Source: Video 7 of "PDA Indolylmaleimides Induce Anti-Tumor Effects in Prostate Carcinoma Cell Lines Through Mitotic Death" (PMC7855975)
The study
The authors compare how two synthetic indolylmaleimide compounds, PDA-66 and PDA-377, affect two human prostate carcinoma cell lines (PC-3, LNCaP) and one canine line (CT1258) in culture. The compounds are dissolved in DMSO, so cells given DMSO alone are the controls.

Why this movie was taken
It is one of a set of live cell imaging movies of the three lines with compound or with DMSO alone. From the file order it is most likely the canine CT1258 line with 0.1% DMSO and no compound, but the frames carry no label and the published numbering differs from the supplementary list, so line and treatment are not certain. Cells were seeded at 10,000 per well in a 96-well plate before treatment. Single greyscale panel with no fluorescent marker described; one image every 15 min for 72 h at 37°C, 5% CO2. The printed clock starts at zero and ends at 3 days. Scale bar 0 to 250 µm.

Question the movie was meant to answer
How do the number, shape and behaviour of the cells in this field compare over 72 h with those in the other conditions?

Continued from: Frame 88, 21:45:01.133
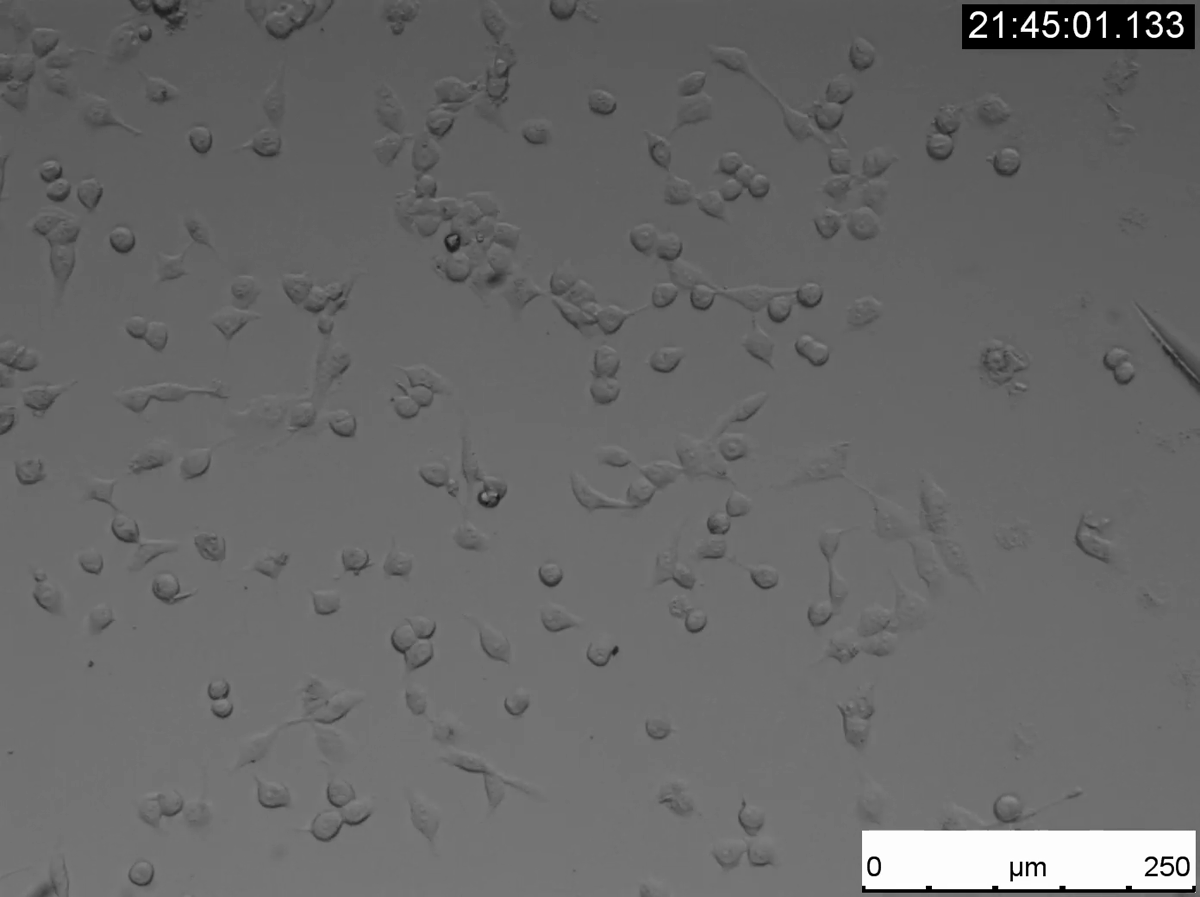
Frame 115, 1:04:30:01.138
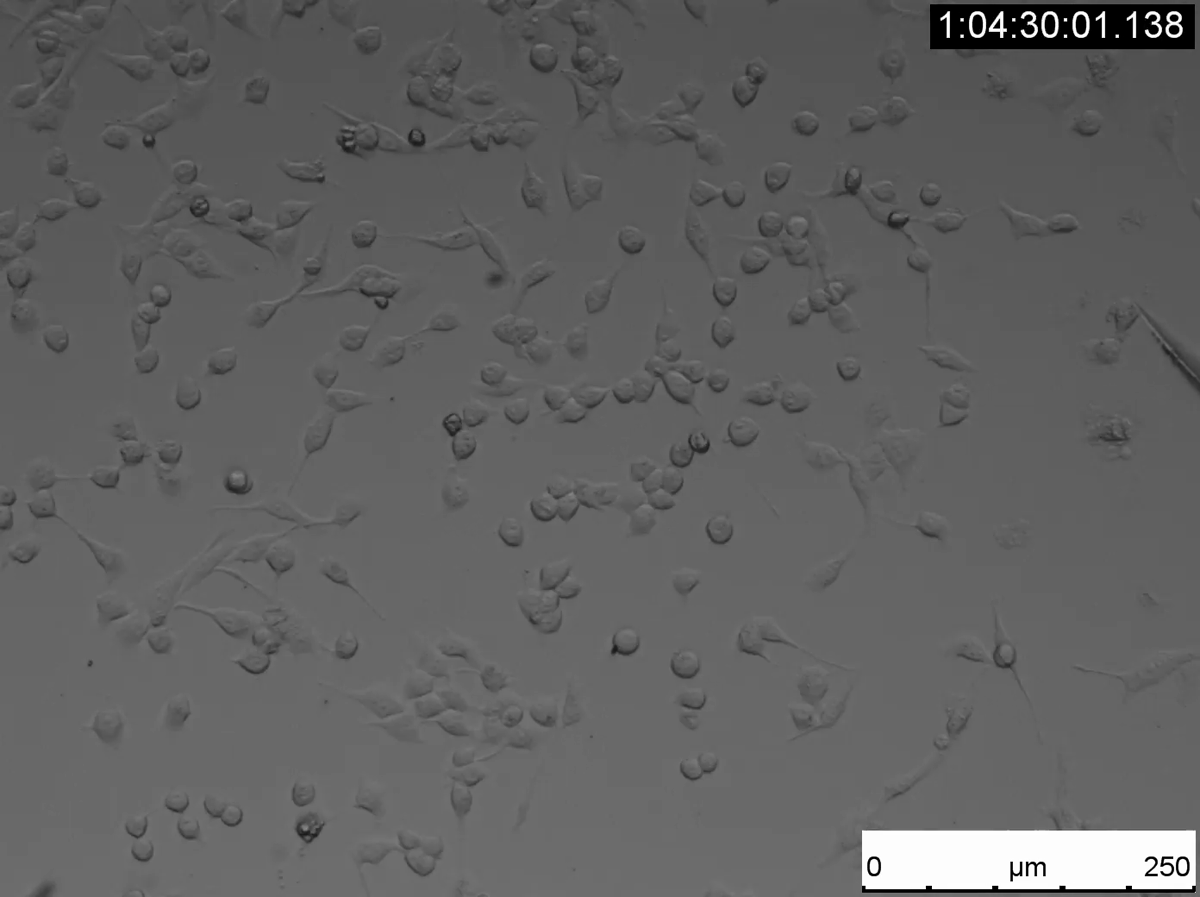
The population is still expanding, but individual deaths are accumulating alongside the growth. The field holds noticeably more cells than at 21:45. Below the centre, a lone sphere seen at 27:30 is now a touching pair of smaller cells, probably a fresh division. A flat island of about a dozen cells has gathered lower left of it, while other cells form loose rows.

Dark, dense bodies have risen from a few to roughly eight or more, probably dead or dying cells, apoptotic in appearance. Since the population has also grown, this may be ordinary turnover; a slow toxic effect can't be excluded. The body noted below the centre persists beside changing neighbours and has shifted with them. A second, seen by 26:15, appears to have been carried some 60 µm among moving cells. Adhesion probably drags them along; engulfment is not shown.

Toward the scratch, sparse cells stretch very long processes, which suggests that free substrate permits strong spreading. A knobbly cell there has drifted toward the scratch for hours without fragmenting, so its rough surface need not mean death.

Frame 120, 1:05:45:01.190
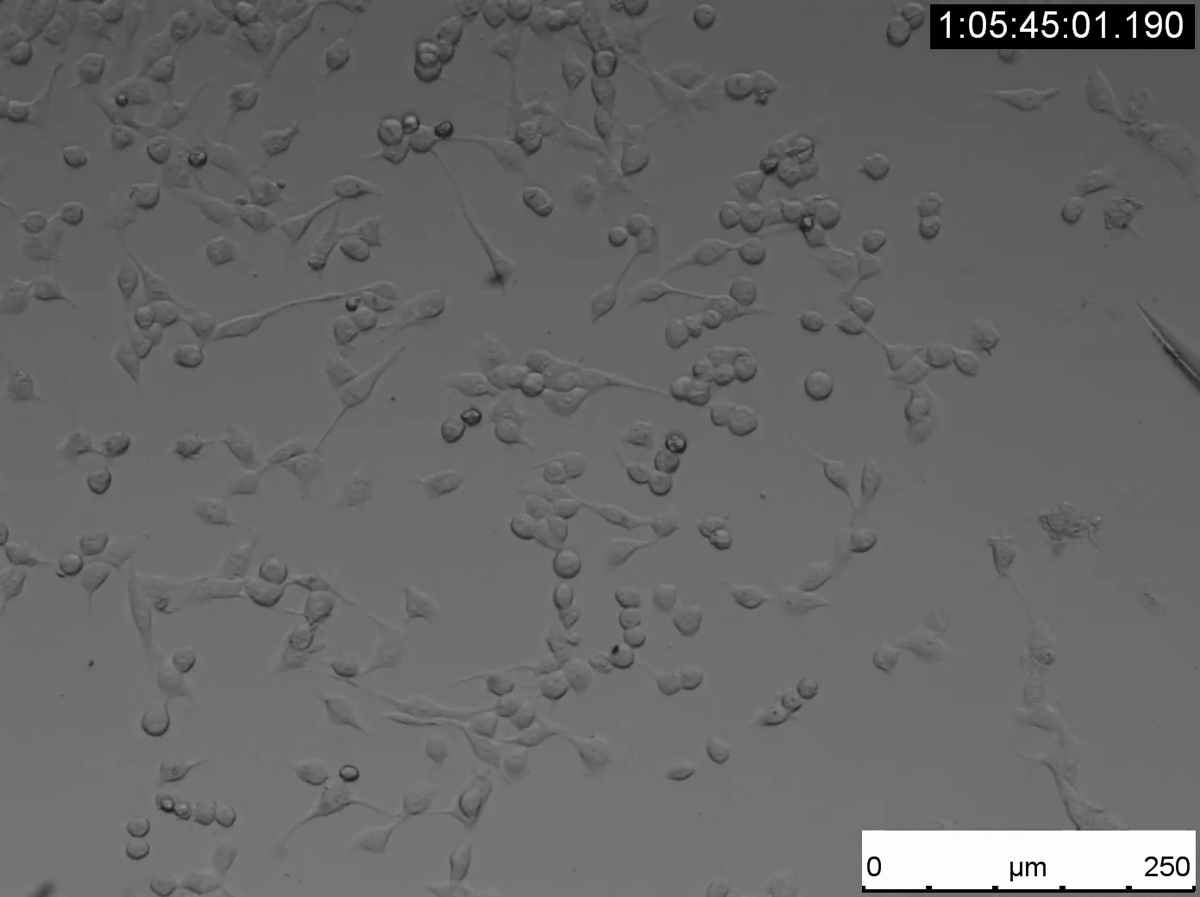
The population is still cycling strongly, with several cells at different stages of mitosis. Above the centre, a spread cell rounds by 05:15 on day 2 and is now an oval with two lobes, probably in anaphase or early cytokinesis. Right of centre, a flat cell became a large sphere by 05:30, as expected on mitotic entry. Its neighbour to the left, rounded from 04:30 to 05:15, became a pair by 05:30. Below these, another cell has been fully round since about 04:00 and has split only now, after some 1.5 h, so mitotic timing varies. The low pair I called a fresh division has separated and is flattening, which supports that reading.

Migration keeps remodelling contacts: the long central row has contracted into two clusters linked by one thin process, while the lower-left island has stretched into strands. Two dense bodies at upper right have moved roughly 70 µm into a new cluster, probably dragged by adhesion to living cells. Deaths have not clearly increased.

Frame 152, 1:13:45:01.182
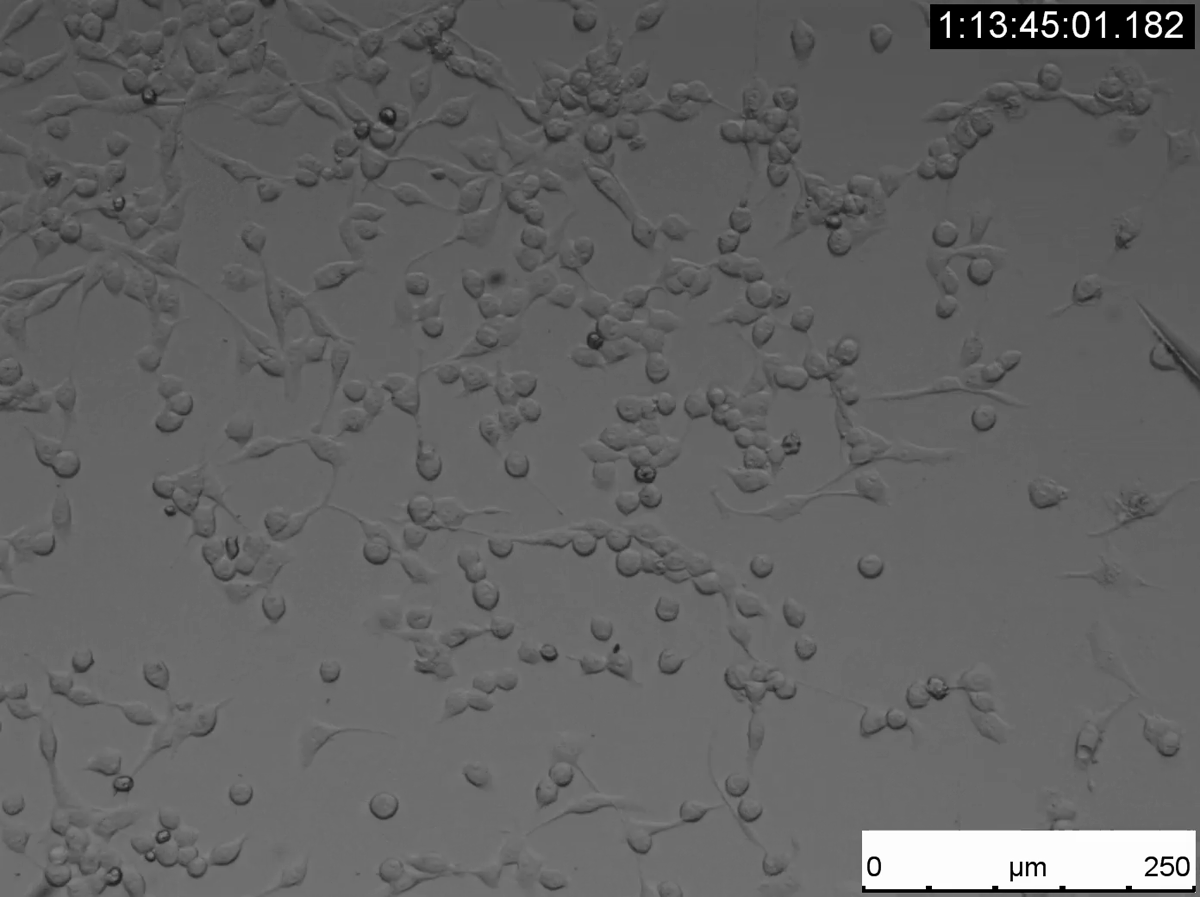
The population keeps expanding and is organising into strands and clusters, although much of the substrate is still free. The field holds over a third more cells than 8 h ago, and a curved file now reaches into the sparse area toward the upper right. Large isolated spheres and small rounded pairs persist, so cells are probably still dividing, although I have not traced lineages here.

Contacts remain dynamic: a strand crossing the centre at 07:00 has broken up by 08:30. Another, lower down, is present from 11:00 until now, although its members shift. Crowding, cell-cell adhesion and actomyosin tension could together sustain such strands.

At the edge of a cluster right of centre, a mass of blebs is present by 11:45, stays at the cluster's edge for about 2 h and is now a knobbly dark body, probably an apoptotic cell. One older dense body has been carried roughly 100 µm beside living cells, so dead cells appear to be passively dragged. Near the lower end of the scratch, a residue patch that had not moved since 0 h is crossed by rough-surfaced cells from about 10:30 and has gone within 2 h, again suggesting clearance by crawling cells. Dark bodies have risen little relative to living cells, which favours turnover over strong toxicity.

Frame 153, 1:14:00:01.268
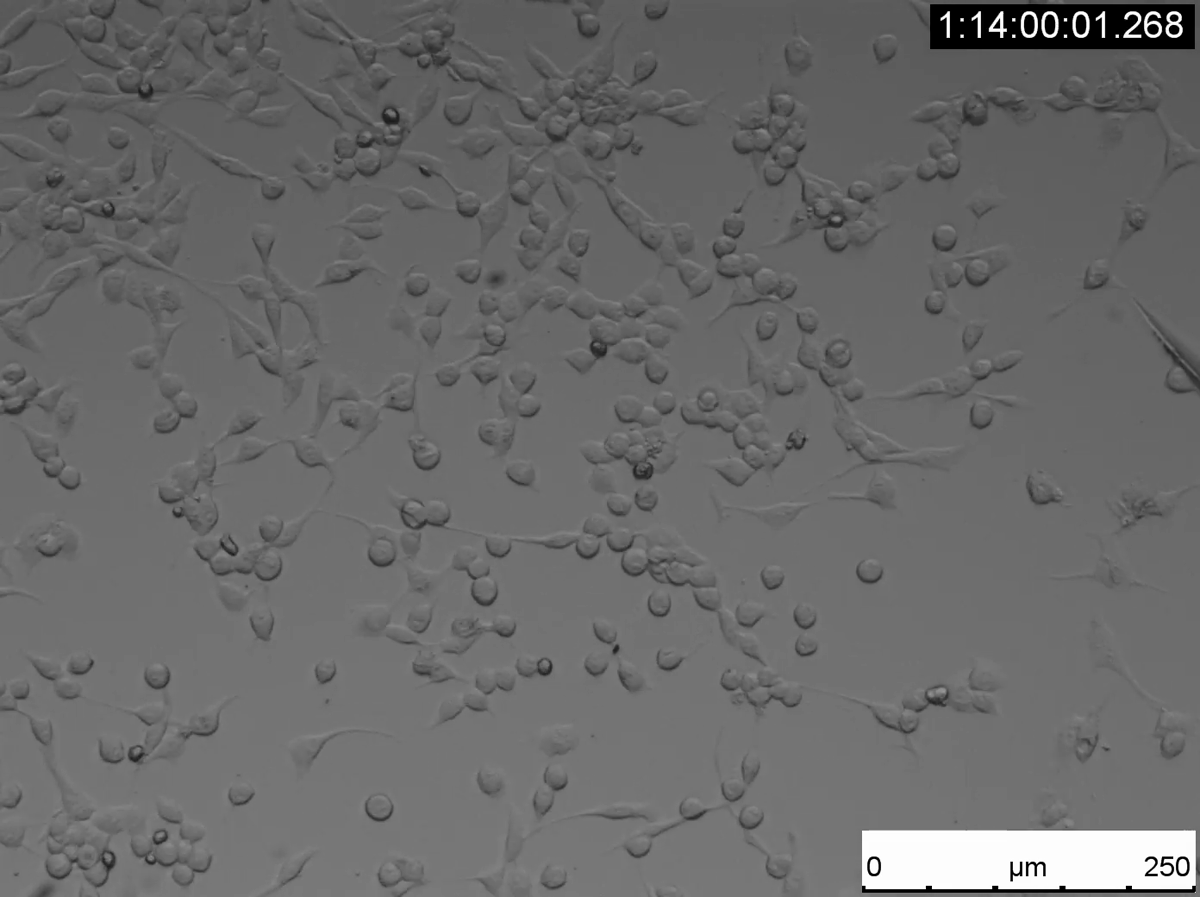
The population keeps rounding, dividing and reconnecting, without a clear change in overall growth over this interval. At the left edge, a sphere below a flatter cell has been replaced by two smaller touching cells, probably fresh daughters. Lower left, a teardrop-shaped cell has withdrawn its tail and become a smooth sphere, as expected on mitotic entry. Just above the central strand, however, a rounded cell is spreading again without having split, so rounding alone doesn't identify mitosis. The large sphere near the lower edge remains undivided.

Toward the scratch, sparse cells have joined through long processes into a chain that meets the curved file, probably by actin-driven protrusion followed by cell-cell adhesion. Lower left, a dense body has moved about 25 µm beside a displaced living cell, again suggesting passive dragging. One cell in the curved file has become dark and compact; it could be an early death or a refractile rounded cell. The evidence still favours turnover over widespread toxicity.

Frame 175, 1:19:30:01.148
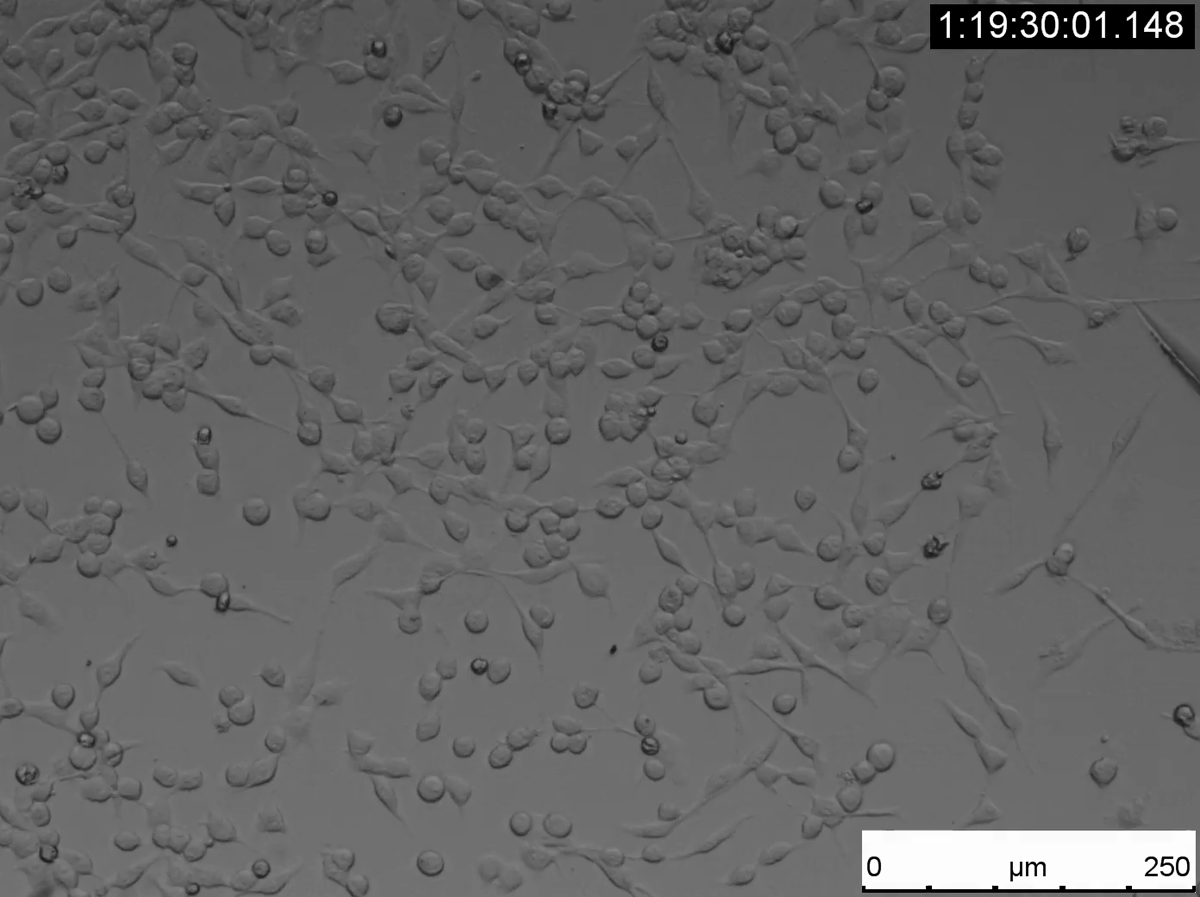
The population is still expanding, and its cells now link into a loose network around open patches of substrate. The field holds more cells than at 14:00, and fewer large gaps remain toward the scratch. Division contributes: the lone sphere right of the central strand was still single at 15:00 and had become a touching pair by 15:45.

The network is a shifting one. The central strand had split into compact clumps and elongated cells by 15:45, and new strands and an arch have since formed nearby. Higher density probably lets protrusions find neighbours sooner, while actomyosin traction keeps breaking the links.

A fixed speck below the centre rules out field drift, yet two knobbly dark bodies have each moved roughly 100 µm. One often lay apart from cell bodies, so dragging by thin processes is possible but unproven; limited motility in a stressed cell is an alternative. Dark bodies are probably somewhat more numerous, but growth still outpaces loss.

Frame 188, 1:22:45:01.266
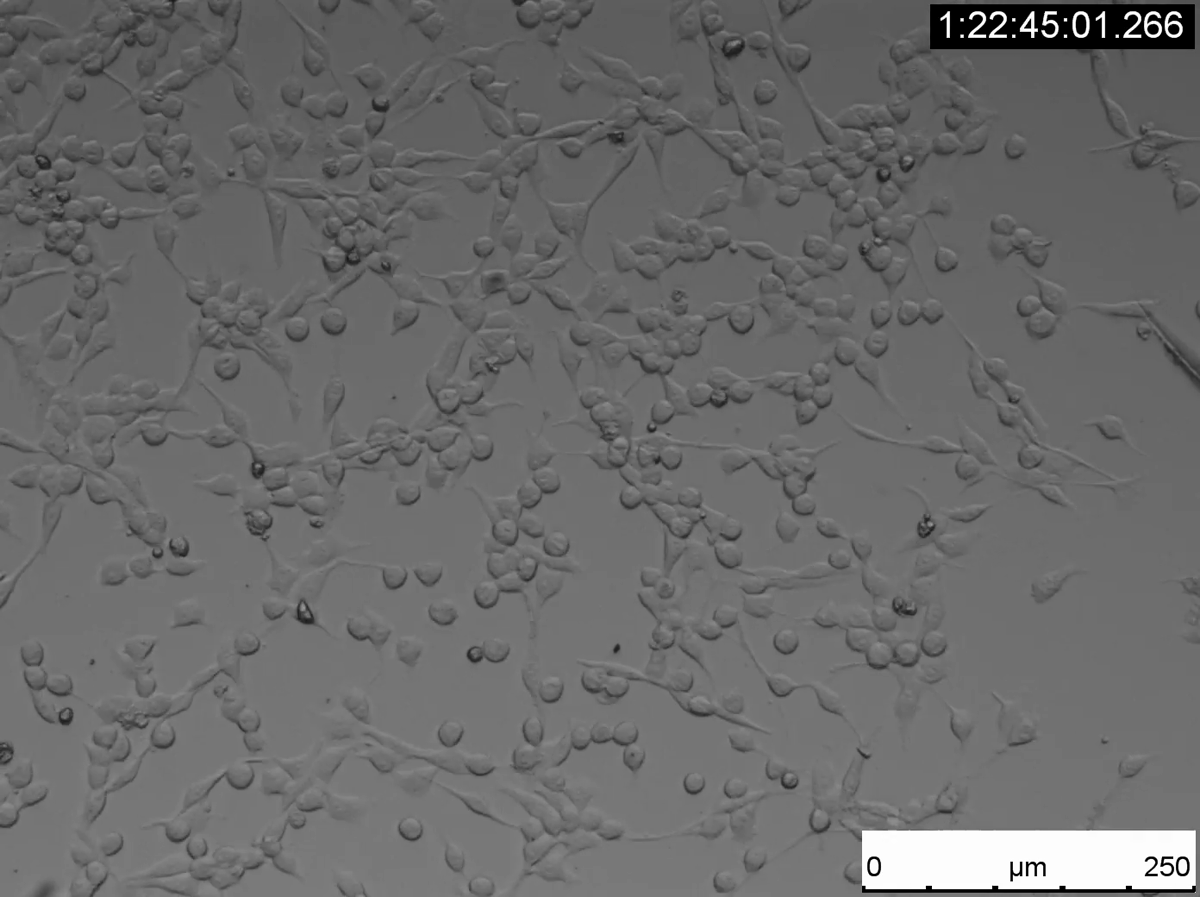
The cells are rebuilding their network faster than the population visibly grows. The central arches have broken up, and a long strand with new side branches now spans the upper field. Most of the stretched cells on the sparse lower right side have gone from there, by retraction or migration, so even the spread state near the scratch is temporary.

Division continues: the isolated sphere left of centre stayed round from 19:30 to 20:30, was elongated at 20:45 and a touching pair by 21:00.

At least two further losses are likely. To the left of that site, at the end of a strand, a ruffled mass appears by 21:30, tightens into blebs by 22:00 and becomes a smooth dense ball by 22:45. A second ruffled mass appears near the division site by 22:15 and is a knobbly ball by 22:45. Both sequences suggest apoptotic blebbing and condensation within about an hour, though neither parent cell can be traced.

Just below, a dense body has stayed with one tailed cell for over 3 h while both moved about 65 µm, its outline changing from oval to angular. This strengthens passive carriage by a living cell; tight adhesion or engulfment could explain it, and the frames cannot tell which.

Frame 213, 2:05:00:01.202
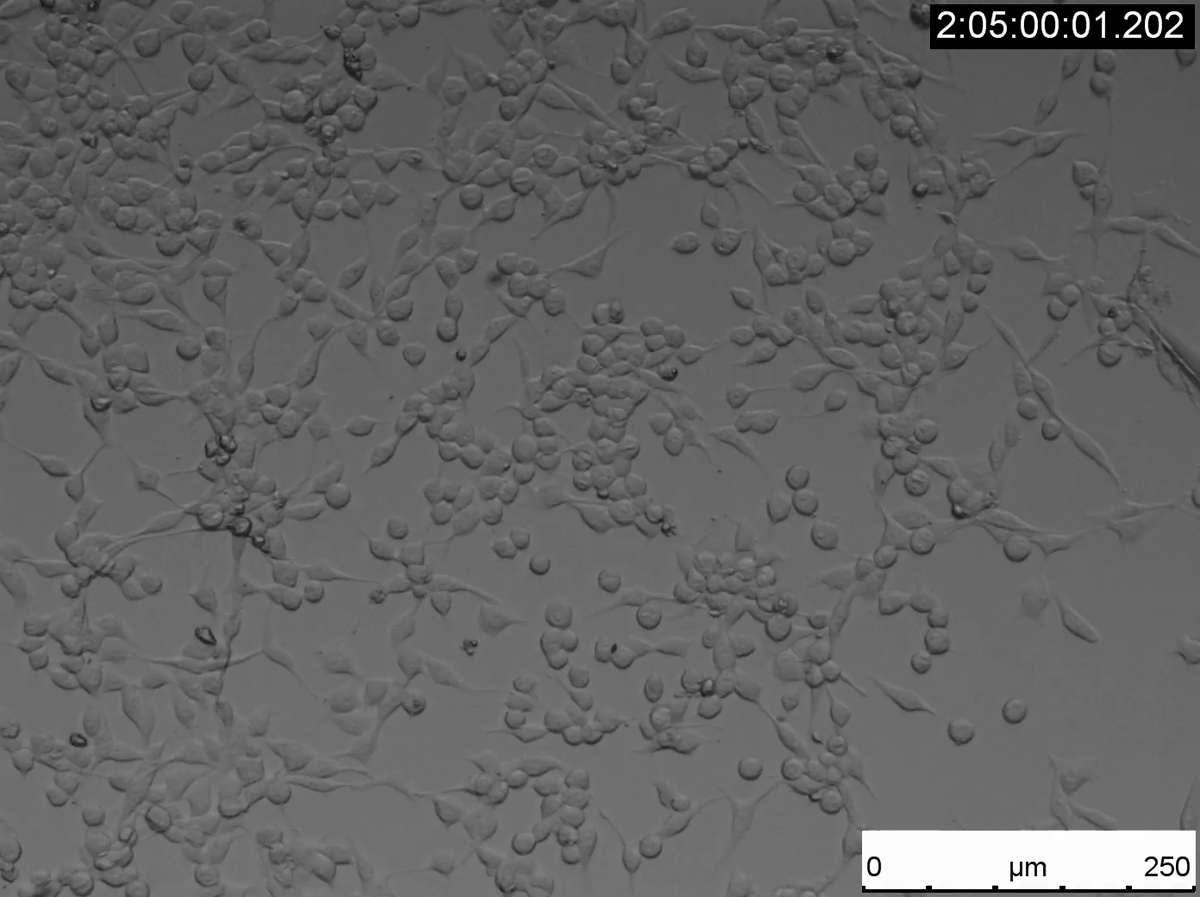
The population is still growing and is crowding into larger aggregates, so contacts now form faster than they break in places. The upper left has filled with cells, and strands near the centre had gathered into a dense island by 05:00, with a second below it. Cell-cell adhesion plus actomyosin traction could do this, with local division adding members. Links elsewhere remain short-lived: a long bridge below the left strand was stretched at 02:00 and 03:00, then gone by 05:00.

Division probably continues. Low in the field, a large sphere beside a dense body was replaced by several smaller round cells by 02:00. Those cells soon left while the body stayed put, so carriage is not universal; by 05:00 it looks fragmented, perhaps late breakdown of a dead cell.

At the left strand junction, dense bodies have accumulated. The earlier knobbly ball probably condensed into one of them, which supports apoptosis, while others may have been dragged in. Loss is rising locally, but growth still exceeds it.

